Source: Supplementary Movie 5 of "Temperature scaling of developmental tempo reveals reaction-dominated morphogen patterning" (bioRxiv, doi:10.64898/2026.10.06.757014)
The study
The authors raise embryos of the medaka fish (Oryzias latipes) at different temperatures and measure developmental speed and the clearance, diffusion and distribution of the signalling proteins Squint and Cyclops (Nodal ligands) and their inhibitor Lefty. Clearance is measured by photoconverting a Dendra2 tag from green to red with 405 nm light and following the red signal over time.

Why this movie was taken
It is a control for the effect of repeated imaging on the clearance measurements. A living embryo was injected with mRNA encoding Squint-Dendra2 (50 ng/µl); in the standard assay, injection is at the one-cell stage and imaging follows about 7 h later. Confocal imaging at 28°C began immediately after photoconversion. The magenta signal is presumably the converted (red) Dendra2; the caption does not state the colour. Single panel, 150 frames, 10 s apart (about 25 min), no printed clock. Standard measurements use 30 frames, 10 min apart, with otherwise the same settings. Scale bar 20 µm.

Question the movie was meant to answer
How does the converted Squint-Dendra2 fluorescence behave, in intensity and position, during repeated imaging?

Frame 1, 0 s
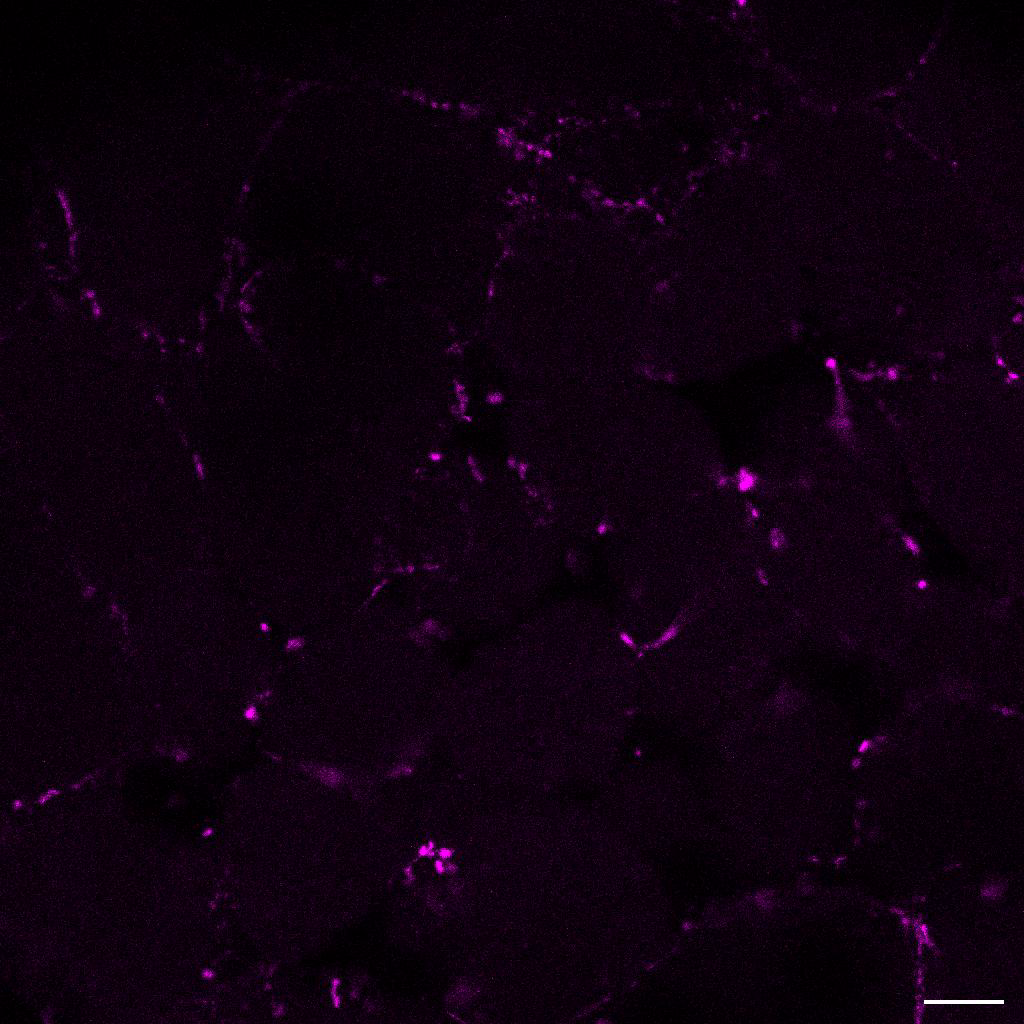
The cells here are blastomeres of an early medaka embryo, probably a blastula if the standard schedule was followed, and they are translating injected mRNA into Squint-Dendra2. Squint is a Nodal ligand: from zebrafish work, it is made as a precursor, secreted, cleaved, and spreads between cells, binding Activin-type receptors with the co-receptor Oep to activate Smad2 and induce mesendoderm. Endocytosis and degradation then remove it. Photoconversion marks only the protein present at the flash, so newly made Squint does not add to the signal. Its decline should report clearance, provided imaging itself neither bleaches Dendra2 nor converts more of it; sampling every 10 s rather than every 10 min tests that.

At the start, converted Squint is unevenly distributed. It decorates the borders of large, rounded cells as dots and short streaks, with the brightest clusters often near junctions where several cells meet. These are probably ligand held at cell surfaces or in narrow clefts, though some could be endocytic or secretory vesicles, which cannot be told apart without a membrane marker. The cell interiors carry only a faint haze, either unsecreted protein or autofluorescence. The wider gaps between cells are darker still, so little freely dissolved ligand is detectable there, but a few already hold isolated dots, and one holds a small rounded body with a bright side. Some ligand therefore sits inside gaps, perhaps on thin protrusions or extracellular fragments. One frame cannot show loss or movement.

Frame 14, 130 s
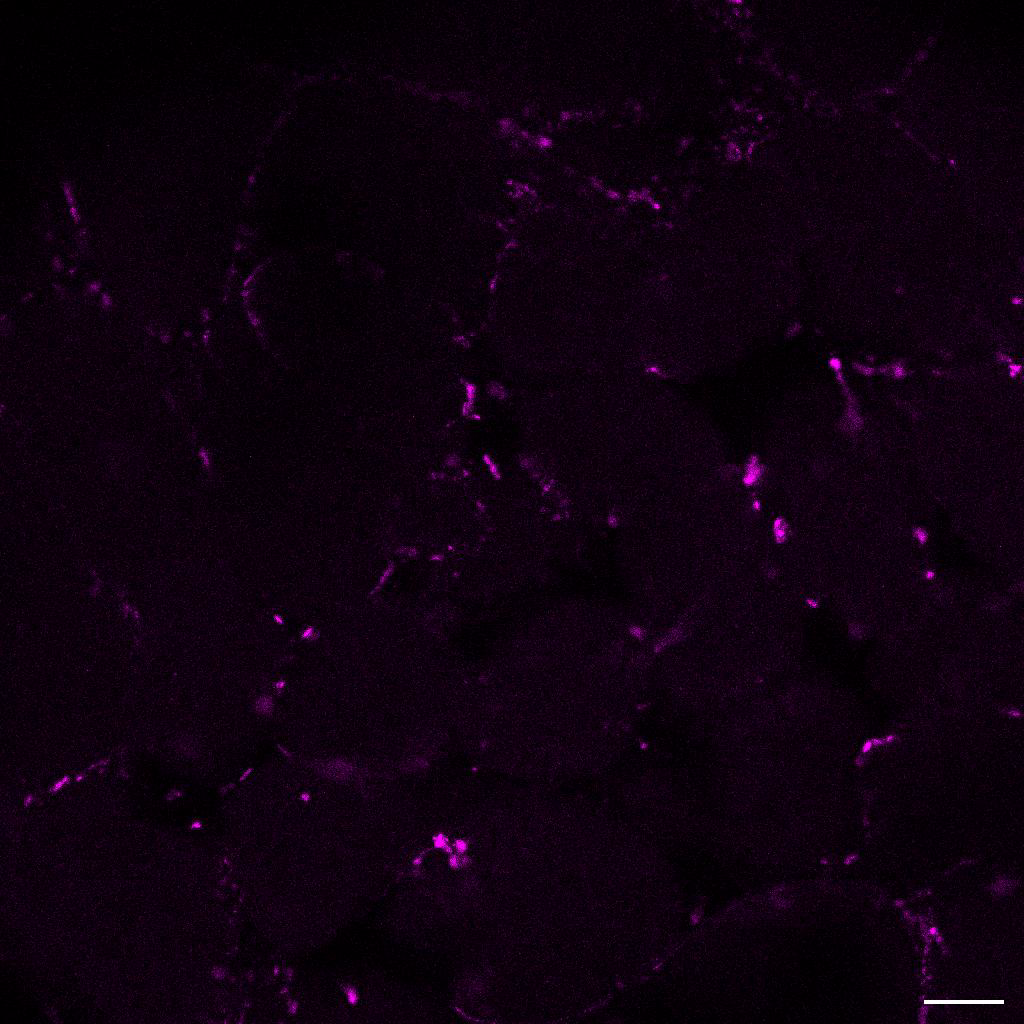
Converted Squint largely keeps its pattern over these two minutes, staying in dots and streaks along the same cell borders, with no visible spread of ligand into the cell interiors or wider gaps. Most of it is therefore probably held at surfaces, in narrow clefts or in vesicles, although a fast, dilute free fraction would be missed.

Individual deposits change in opposite directions. The V-shaped streak where cells meet near the centre of the field fades steadily, while a dot along the border below the large gap brightens, and others appear beside gaps. New synthesis cannot explain the gains, since it yields unconverted Dendra2. More likely, deposits move into and out of the thin optical section, because the blastomeres are shifting: many border dots move together by about 2–4 µm, less in some regions, and some gaps change shape. Bright clusters persist, so uniform, severe bleaching is not evident, but mild loss cannot be excluded by eye.

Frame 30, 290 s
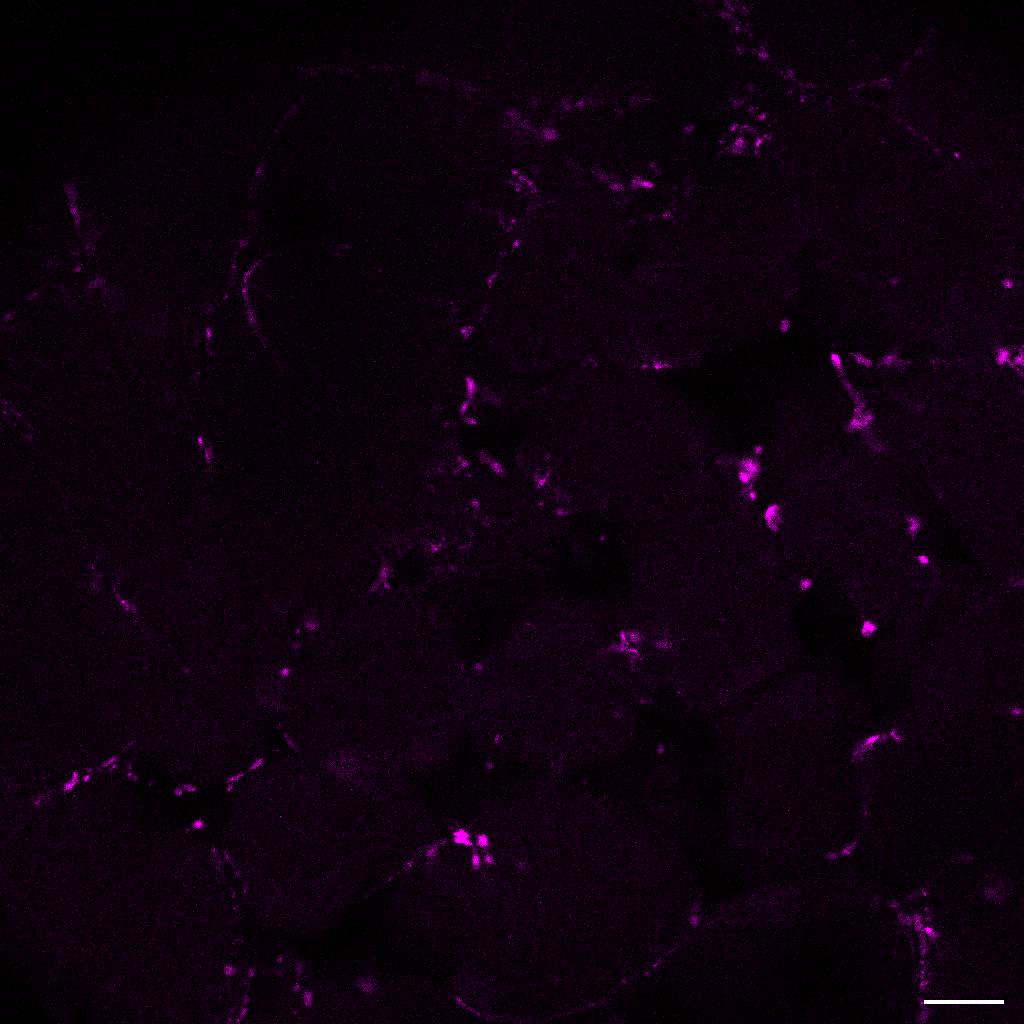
By 290 s the embryo has had 30 exposures, as many as a full standard clearance series, and converted Squint still marks the same cell borders and junction clusters. Mean signal is about 4% below its starting level, too little to see by eye, so neither severe bleaching nor rapid clearance is apparent. Mild bleaching, slow clearance and small focus changes could each account for a loss of that size.

Local changes still go both ways. A hazy patch at the edge of a gap on the right sharpens into a compact bright dot by about 210 s and then persists, and a faint smear near the centre becomes a cluster of points, while a bright dot near the lower edge blurs and fades. This fits deposits moving into and out of focus, although local clustering of ligand is possible.

The blastomeres keep rearranging: the lower-central cluster and the dots on the right-hand border shift in different directions by roughly 3–6 µm, while other deposits barely move. That argues against simple stage drift. Gaps around the lower-central cells also widen, so the ligand appears to be carried with the cell borders rather than spreading visibly from them.

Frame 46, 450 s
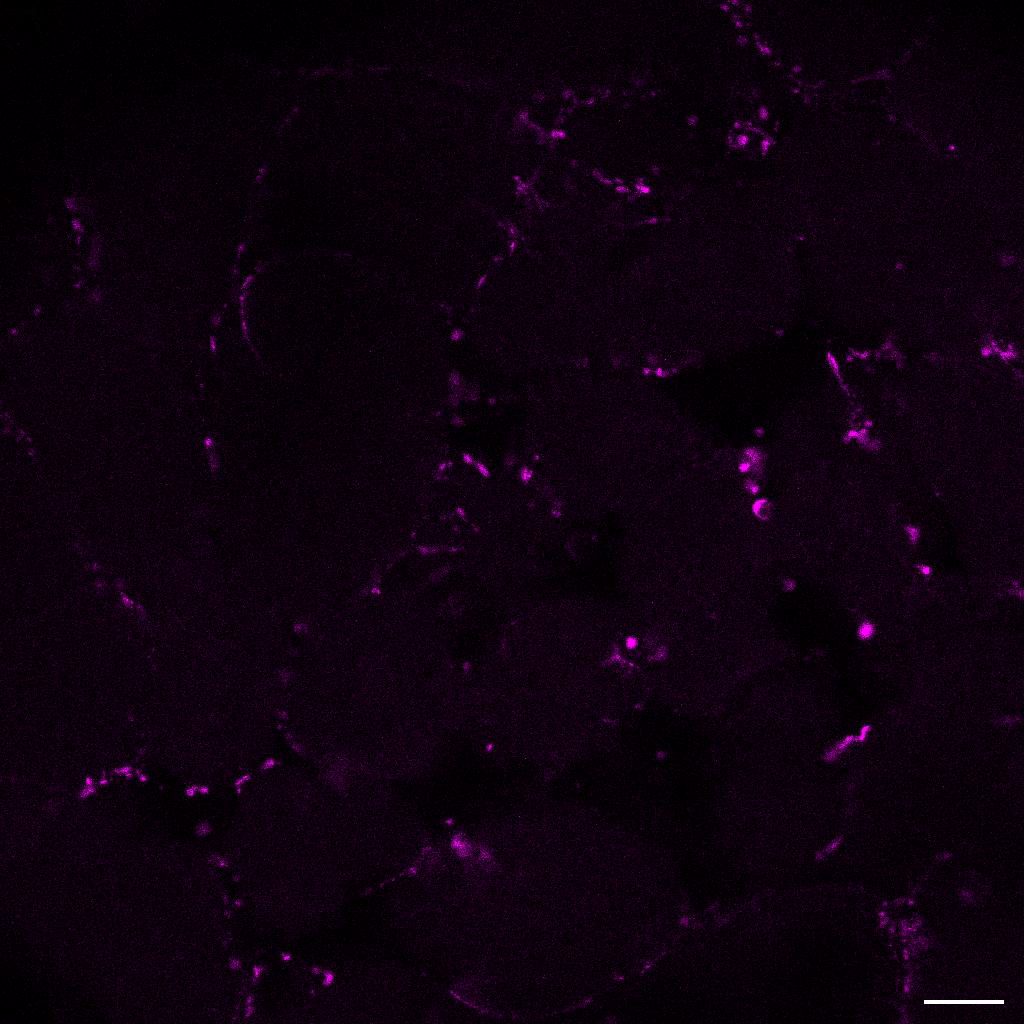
After 46 exposures, about 1.5 times a standard series, converted Squint still marks the same borders and junctions. Mean signal is now about 5% below the start, so severe bleaching remains unlikely, although slow loss and changing focus cannot be separated.

The blastomeres keep shifting and carry ligand with their borders: the streak and branched cluster on the lower-right borders move inward by roughly 4–6 µm, while the lower-left border moves about 4 µm the opposite way. One large gap's left edge shifts while the bright deposit on its far side barely moves, which again points to cell rearrangement rather than drift.

The branched central cluster gains a compact bright dot by about 370 s, just as the lower-central cluster blurs and dims. Focus changes probably explain much of this, though ligand could also be gathering locally. A bright junctional deposit now resolves into a crescent a few micrometres wide, suggesting Squint at the rim of a rounded structure, perhaps a large vesicle or small membrane protrusion.

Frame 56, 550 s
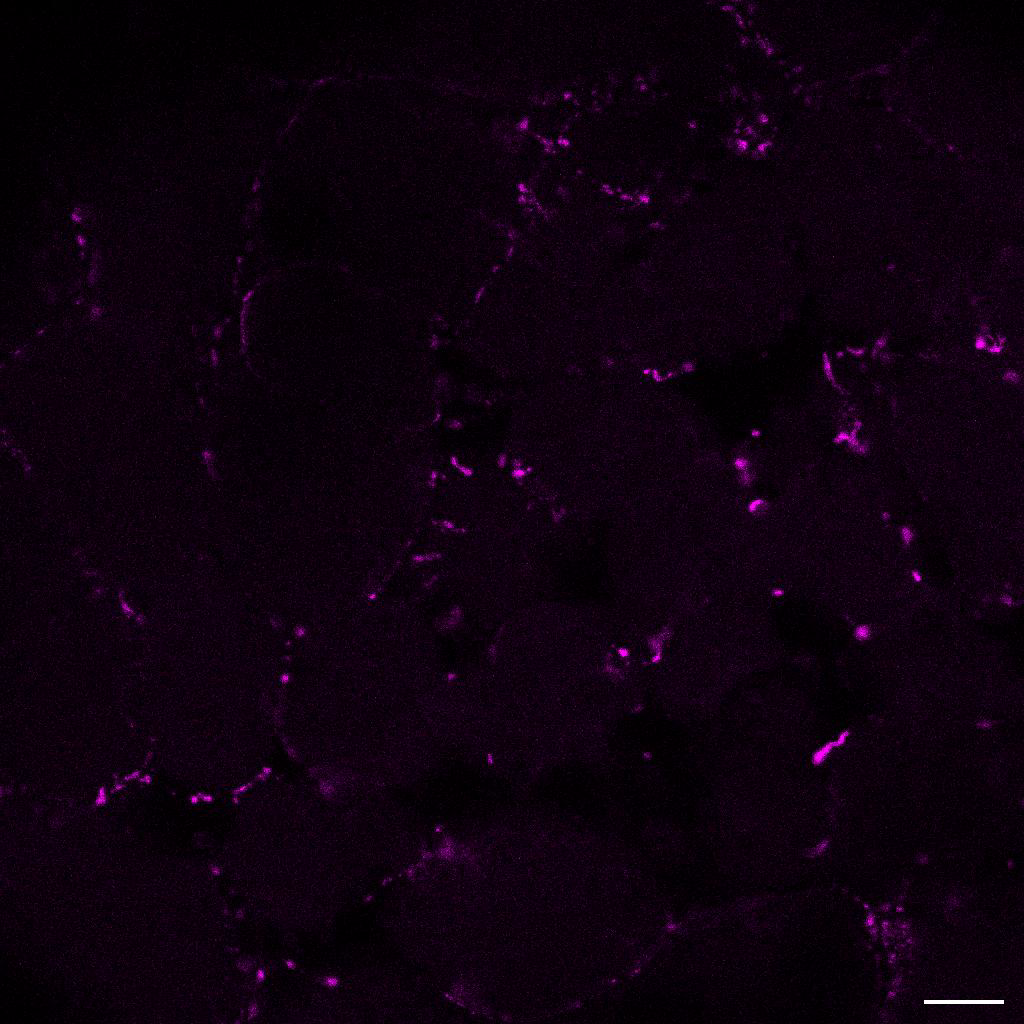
After 56 exposures, nearly twice a standard series, converted Squint still marks the same borders and junctions. Mean signal sits about 5% below its starting level and has stopped falling, which argues against bleaching that accumulates steadily with each exposure.

The ligand still travels with rearranging cells. The lower-right streak and the branched cluster below it move inward by another 4 µm or so, continuing their earlier shift, while deposits around the large upper gap move only 1–2 µm.

Brightness changes remain local and opposed. The compact dot beside the right-hand gap softens and dims from about 500 s, while a blurred spot across that gap sharpens and the nearby streak becomes more evenly bright. In the central cluster, the main dot shrinks as its neighbour brightens. Because bleaching cannot cause gains, tilting or sliding of borders through the optical section probably explains most of this; ligand moving between neighbouring deposits is possible. The junctional crescent shortens into a cap, consistent with a rounded structure being cut at a different level.

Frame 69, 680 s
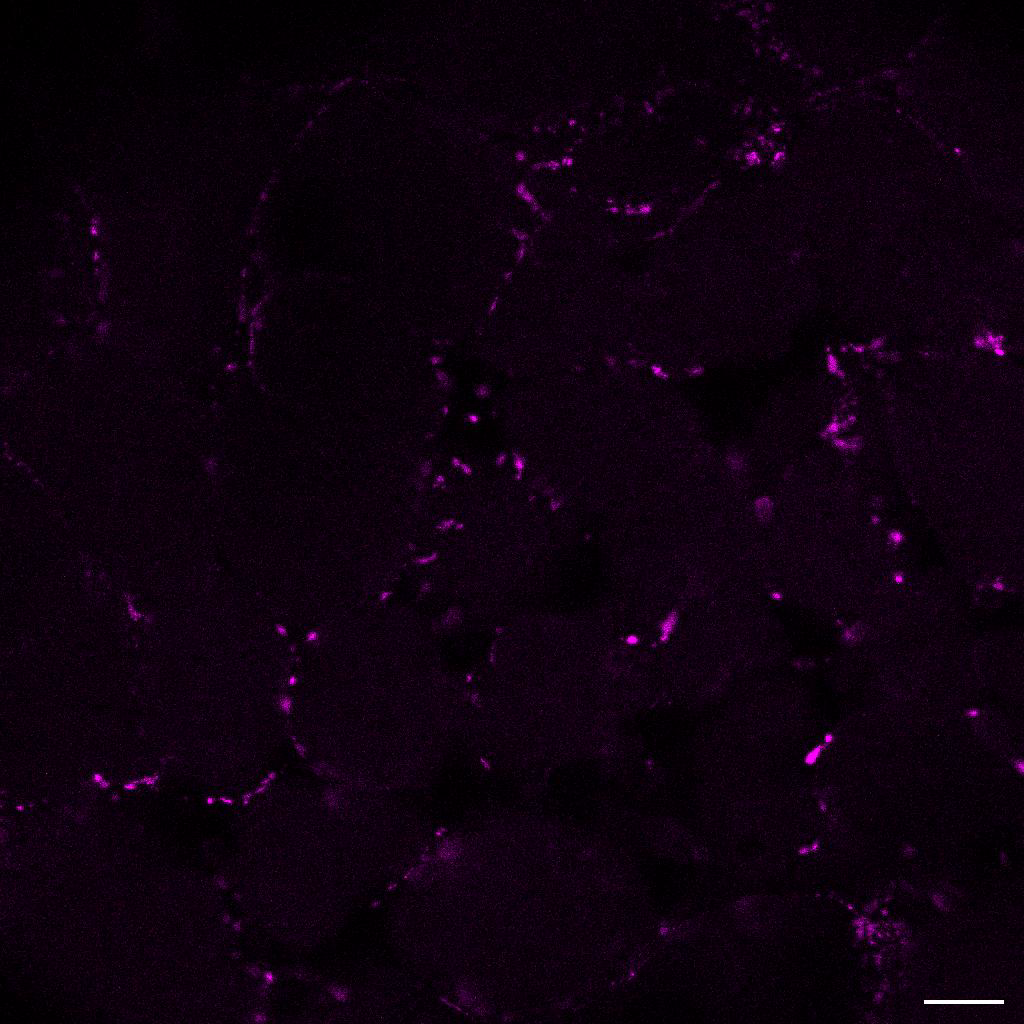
The blastomeres keep rearranging, and converted Squint stays on the same borders and junctions after 69 exposures, about 2.3 times a standard series. Mean signal is about 4% below the start and no longer falling. The deposits along the right-hand border move inward by about 2–4 µm, and those on the far-left border move 4–5 µm in the opposite direction.

The crescent gradually fills in to a dim disc about 5 µm wide, while the spot above it and the dot beside the right-hand gap also fade to haze. Over the same period the central pair brightens and sharpens, and a fine streak appears on an upper border. Opposite changes under equal light fit tilting or sliding through the optical section better than bleaching; the disc is probably a rounded structure now cut near its cap or slightly out of focus.

The dark gap near the centre now holds clearer dots: one already detached from its rim brightens, and a second sharpens above it from about 590–610 s. These could be Squint on thin cell protrusions or extracellular clumps. The lower-right streak shortens into a compact body with a small attached dot, perhaps as its membrane turns.

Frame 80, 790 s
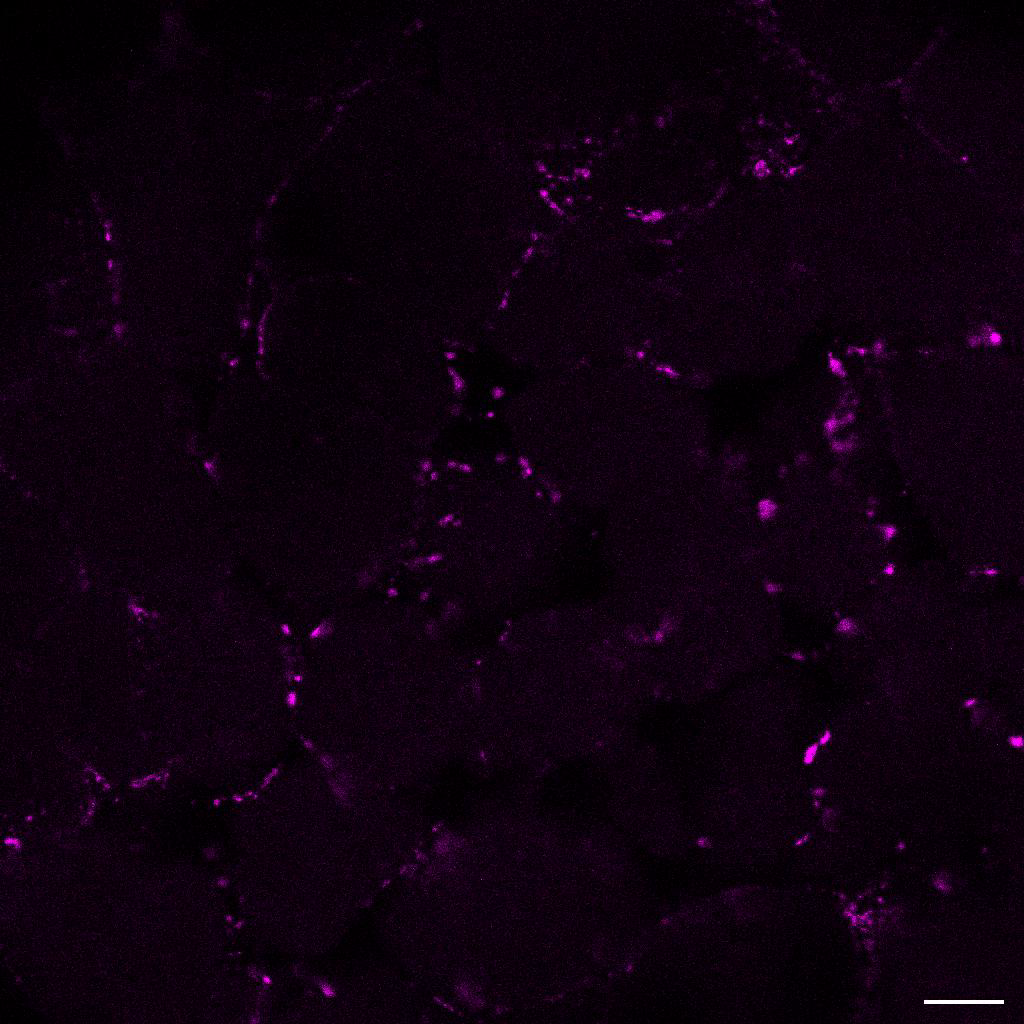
The brightest deposits now show that their dimming is reversible, which points to movement through the optical section rather than bleaching or degradation. After 80 exposures, about 2.7 times a standard series, the dim disc that grew from the crescent condenses into a compact bright spot, and the faded dot beside the right-hand gap sharpens again. Meanwhile the central pair, bright at 700 s, fades to haze. New synthesis cannot restore converted Dendra2, and extra conversion by the imaging light should brighten neighbouring deposits together, so recovery of single deposits probably means refocusing, though local gathering of ligand is possible. Mean signal also recovers slightly, to about 2% below the start.

The blastomeres keep rearranging: Squint on the upper-central borders shifts about 5 µm toward the right-hand cells, while the lower-right streak barely moves. The dots inside the central gap persist and shift about 4 µm with its edge, which favours ligand anchored to cell surfaces or thin protrusions over freely floating clumps. A small gap below that region loses its dark centre, probably as neighbouring cells close it or move into the section.

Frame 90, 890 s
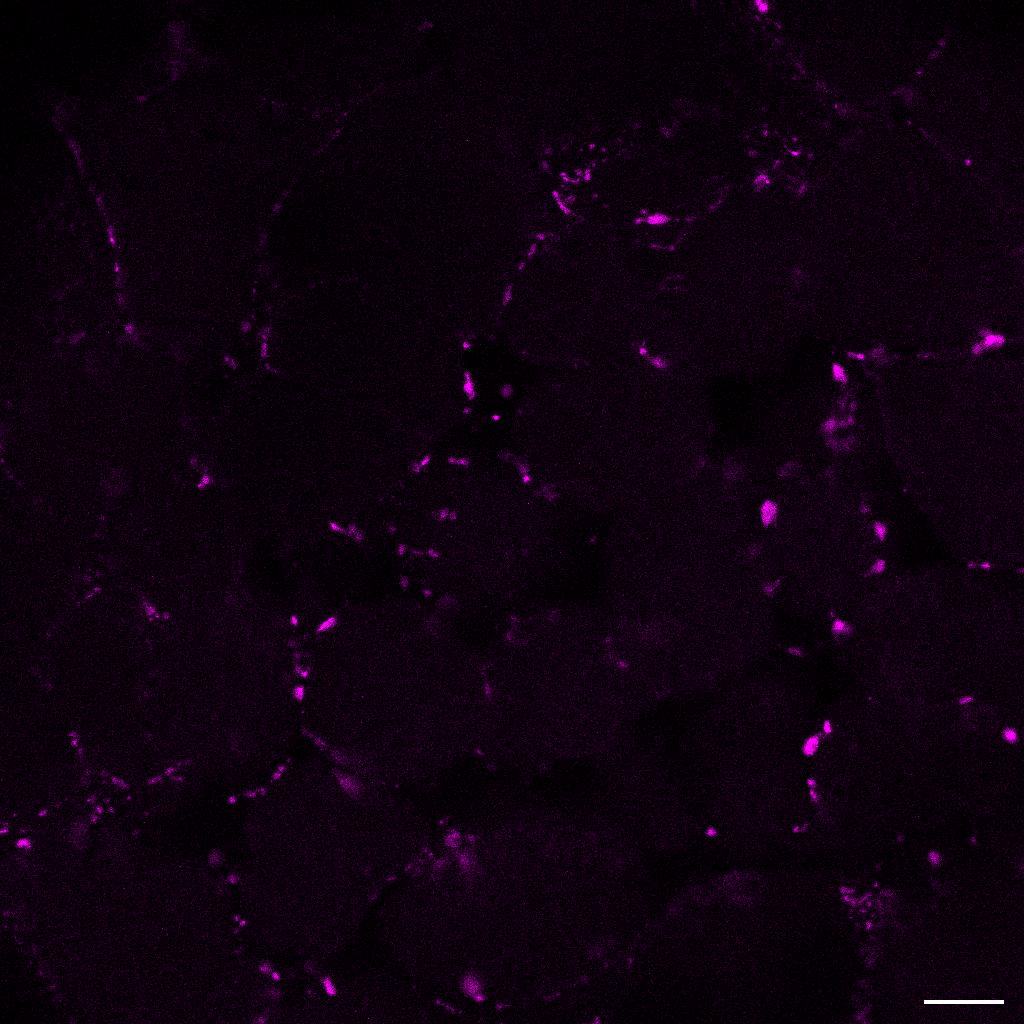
The blastomeres are separating locally, opening a new space beneath the large cell left of centre, and converted Squint travels with the retreating border. A hazy deposit there sharpens into a dot by about 810–840 s, moves away from the neighbouring cluster, and ends as a short streak on the upper edge of a dark gap that is clear by 890 s. It shifts roughly 12–14 µm, while the adjacent cluster moves about 5 µm and the junction below only 2–3 µm. Rounding or protrusive movement of the cell could cause this, as could a deeper gap entering the section. The space shows no diffuse glow, so little ligand is visibly released as the cells part.

The oval lower-central cell stays a single profile, but deposits on opposite sides of it sharpen and brighten together from about 830 s.

After 90 exposures, three standard series, mean signal has returned to its starting level and the bright deposits together are brighter than at 0 s. Bleaching and clearance cannot cause that gain. Ligand-rich membranes entering the section probably do, although conversion by the imaging light or release of stored ligand to the surface could contribute. One dot inside the central gap stays sharp while its neighbour blurs, probably by leaving focus.

